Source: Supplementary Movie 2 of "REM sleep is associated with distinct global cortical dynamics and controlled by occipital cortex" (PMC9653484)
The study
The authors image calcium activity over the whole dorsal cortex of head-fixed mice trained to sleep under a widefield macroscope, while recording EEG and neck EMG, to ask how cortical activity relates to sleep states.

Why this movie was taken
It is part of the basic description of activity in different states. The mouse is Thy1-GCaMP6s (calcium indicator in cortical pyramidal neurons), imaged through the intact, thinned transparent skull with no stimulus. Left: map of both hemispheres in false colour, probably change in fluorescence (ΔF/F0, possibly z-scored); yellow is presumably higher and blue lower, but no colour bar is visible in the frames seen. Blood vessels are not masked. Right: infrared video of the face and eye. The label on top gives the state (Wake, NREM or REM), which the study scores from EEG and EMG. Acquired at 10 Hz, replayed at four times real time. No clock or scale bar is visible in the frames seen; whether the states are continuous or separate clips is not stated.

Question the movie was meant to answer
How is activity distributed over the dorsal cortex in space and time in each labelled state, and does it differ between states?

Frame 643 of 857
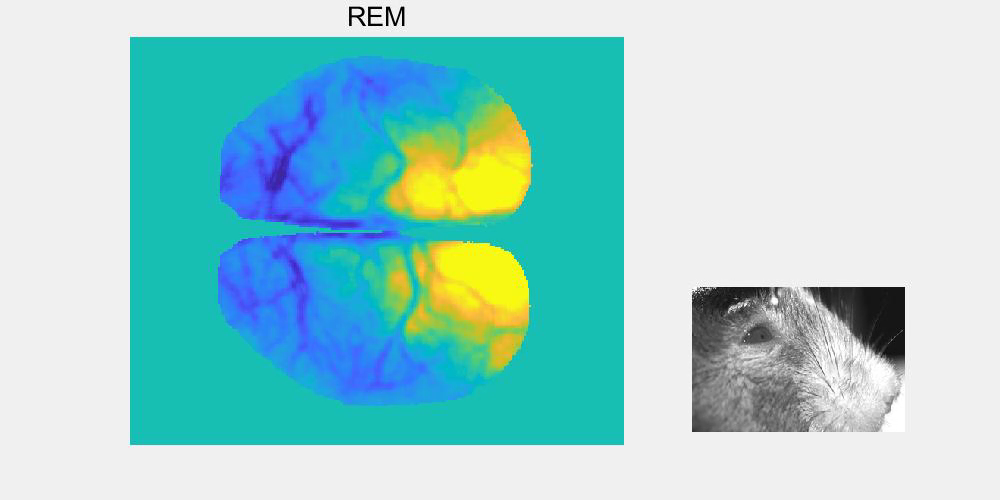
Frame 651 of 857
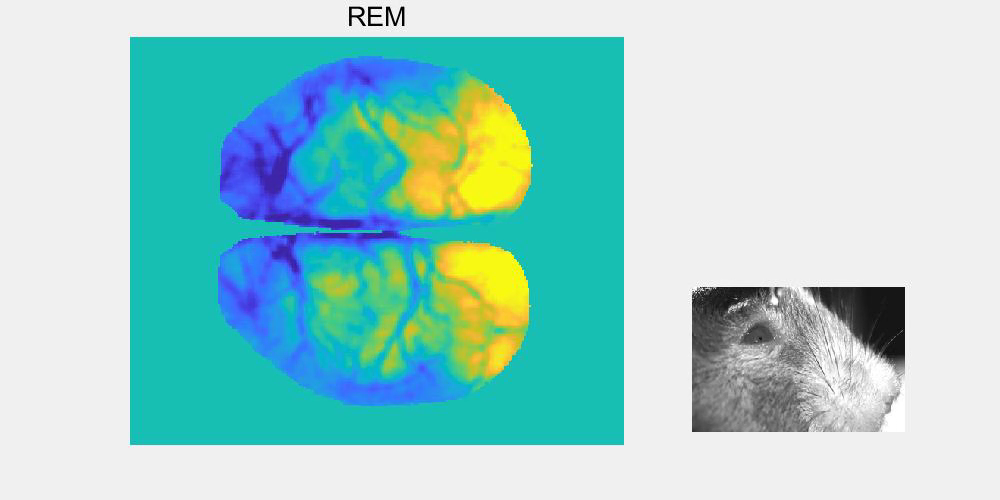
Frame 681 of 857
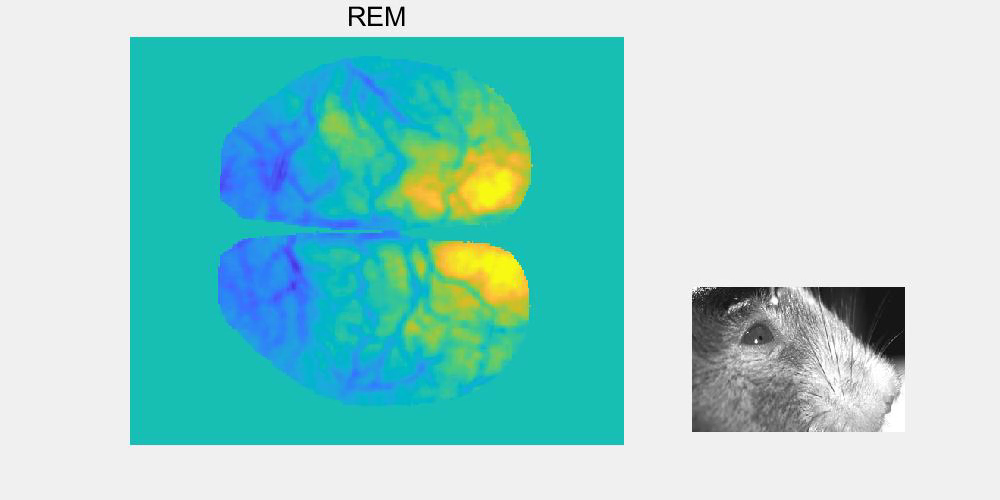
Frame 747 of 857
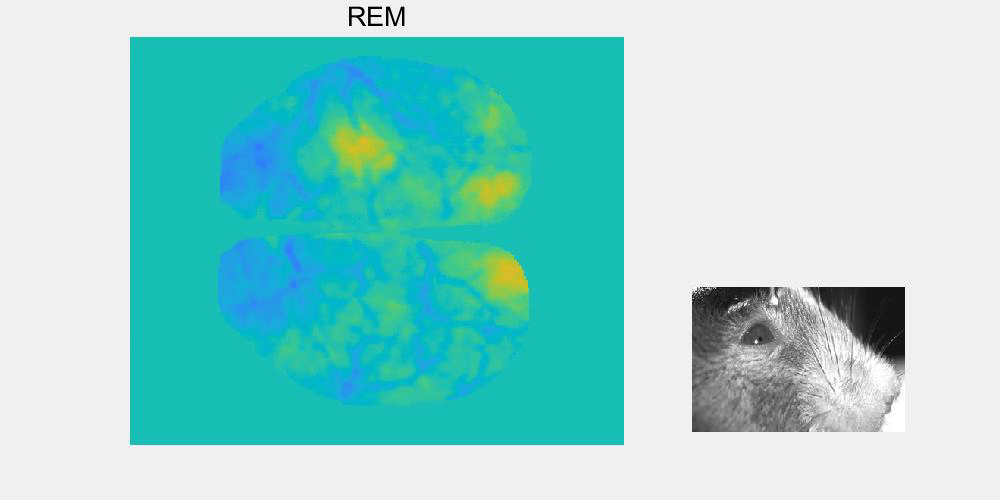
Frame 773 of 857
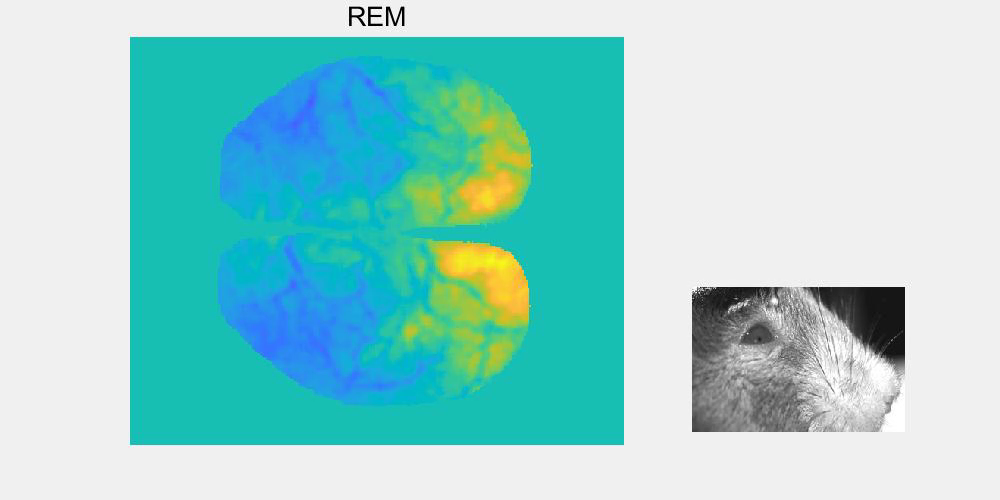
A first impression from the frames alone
Abrupt eyelid, eye or whisker movements come a fraction of a second before most retrosplenial surges. Seen: according to the notes, five of six surge peaks (647, 673, 695, 711, 783; not 759) follow a facial or eye movement by about 0.4-0.8 s, while two eye shifts (733, 831) have no surge. Inference: a phasic brainstem burst could drive facial muscles and, through thalamus, posterior cortex, with slow GCaMP6s delaying the visible peak. This would resemble ponto-geniculo-occipital activity, which is known in other species but not measured here. Some rises were already under way, and twitch feedback, brief arousal or brain movement could give the same order.

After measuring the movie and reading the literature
Eye twitches accompany back-of-cortex surges in REM sleep
In one mouse's REM sleep, 7 of 8 activity peaks at the back of the cortex came within 0.8 seconds after an eye or eyelid movement, a link that the source paper itself measured in four mice and tied to brainstem waves.

During REM sleep the brainstem fires in bursts that jerk the eyes and face, and in cats the same bursts reach visual cortex as PGO waves. The first reader suspected this link here, from facial movements just before surges of retrosplenial activity.

The claim I keep is narrow: in this one REM clip, 7 of 8 peaks of the dominant back-of-cortex pattern follow an eye event by 0.2-0.8 s, where shifted times give 1.6. The count falls to 4 of 8 with only the largest events, still above chance, and is 0 of 8 when movement is required after the peak. Whisker-pad motion predicts retrosplenial peaks no better than chance (2 of 8), though it does so weakly for visual cortex (4 of 10). Several eye events are slight in the face crops.

'Before the surge' is too strong. Of seven matched surges, three began before the movement and two in the same sample. Counted per event, retrosplenial cortex rose after only 5 of 8, not significant, and visual cortex after 3 of 8. Retrosplenial brightness is clipped around the first two peaks, and surges are relative to anterior cortex. In wake, four eye events gave no retrosplenial rise, but two of three whisker-pad events did.

Supplementary Movie 3, the only other movie with an eye, fails with the same window (3 of 15). Its eye marker runs about 0.3-1.1 s ahead of its cortex marker, and its eye video is displaced against its own trace while the map is not. A later, wider window, chosen after seeing this, gives 8 and 9 of 15 (both p=0.003). Exact delays read from these movies are therefore unsafe.

The source paper reports the finding. Figure 4f aligns the pattern to eye-movement onset in four mice; Figure 4g-i aligns it to pontine waves, peaking at 0.89 s; Supplementary Figure 14 shows no relation in wake; Supplementary Figure 12 links it to phasic REM. The authors propose that it is the cortical side of mouse PGO waves, a recording added after review. Human imaging describes retrosplenial activation locked to REM eye movements.

A shared phasic brainstem drive is my explanation. The association is seen; the cause is untested in this movie. The one possible novelty, that eye movements mark the spread from retrosplenial to visual cortex, failed its test: visual exceeded retrosplenial rise in 3 of 8 events here and 7 of 18 in Movie 3. The paper already shows the spread itself. Interest is low: a correct reading of a published result.

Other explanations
1. Twitch feedback or visual reafference drives cortex (about 10%). For: eyes open; movement precedes the peak. Against: 3/7 rises start first; wake eye events raise RSP in 0/4; paper's wake control flat.
2. Brief arousal (about 5%). Against: label stays REM. Not testable here: no EMG trace for these seconds.
3. Brain movement or haemodynamics (about 7%). For: unmasked vessels look dark in surges; no 405-nm channel in this movie. Against: seconds-long bilateral pattern; whisker-pad motion does not predict RSP peaks (2/8); in three sampled Movie 1 frames the 405-nm map is much weaker than the 470-nm map, but those frames carry no state label. GFP control not testable here.
4. Coincidence (about 3%). Against: shift test in two movies, the second with a post-hoc window.
Separate caveat: sub-second lags in these videos may carry a display offset (shown for Movie 3; untestable in the main movie).

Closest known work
PMC9653484 (source, opened): the nearest; same association in 4 mice, plus P-waves. Left as new: nothing established; only the split of the eye-locked signal into RSP and visual cortex, which I could not show consistently.
PMC6220670 (opened, passages): review of human fMRI with retrosplenial and visual activation locked to REM eye movements; brainstem bursts precede REMs and PGO waves; other species and method.
PMC8219679 (opened, passages): rat hippocampus-retrosplenial interaction changes with phasic REM; no eye-aligned cortical map.
PMC9933572 (opened, passages): mouse REM eye movements match virtual head-direction changes in thalamus; no cortical map.
PMC10318054, PMC2808333 (abstract openings only): brainstem control of P-waves in mice and of jaw phasic activity in REM.

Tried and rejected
Visual-minus-RSP change: not reproduced in Movie 3. Whisker pad as predictor: chance for RSP and the posterior pattern, 4/10 (p=0.021) for visual cortex. Eye motion against rate of RSP change: not significant. RSP pre-rise before events beyond chance: not found in either movie (p=0.74, 0.62), although individual rises do start early. NREM eye control: no events, script failed. Movie 3 uncorrected peak window: chance. Movie 3 at 2.5 and 5 MAD, early window: RSP p=0.11 and 0.11, visual p=0.09 and 0.08. Drawn traces of Movie 3: trend, incomplete extraction. Needed but impossible here: GFP or 405-nm control of this clip, pontine recording with the eye video, synchronisation check of the main movie, more REM episodes.

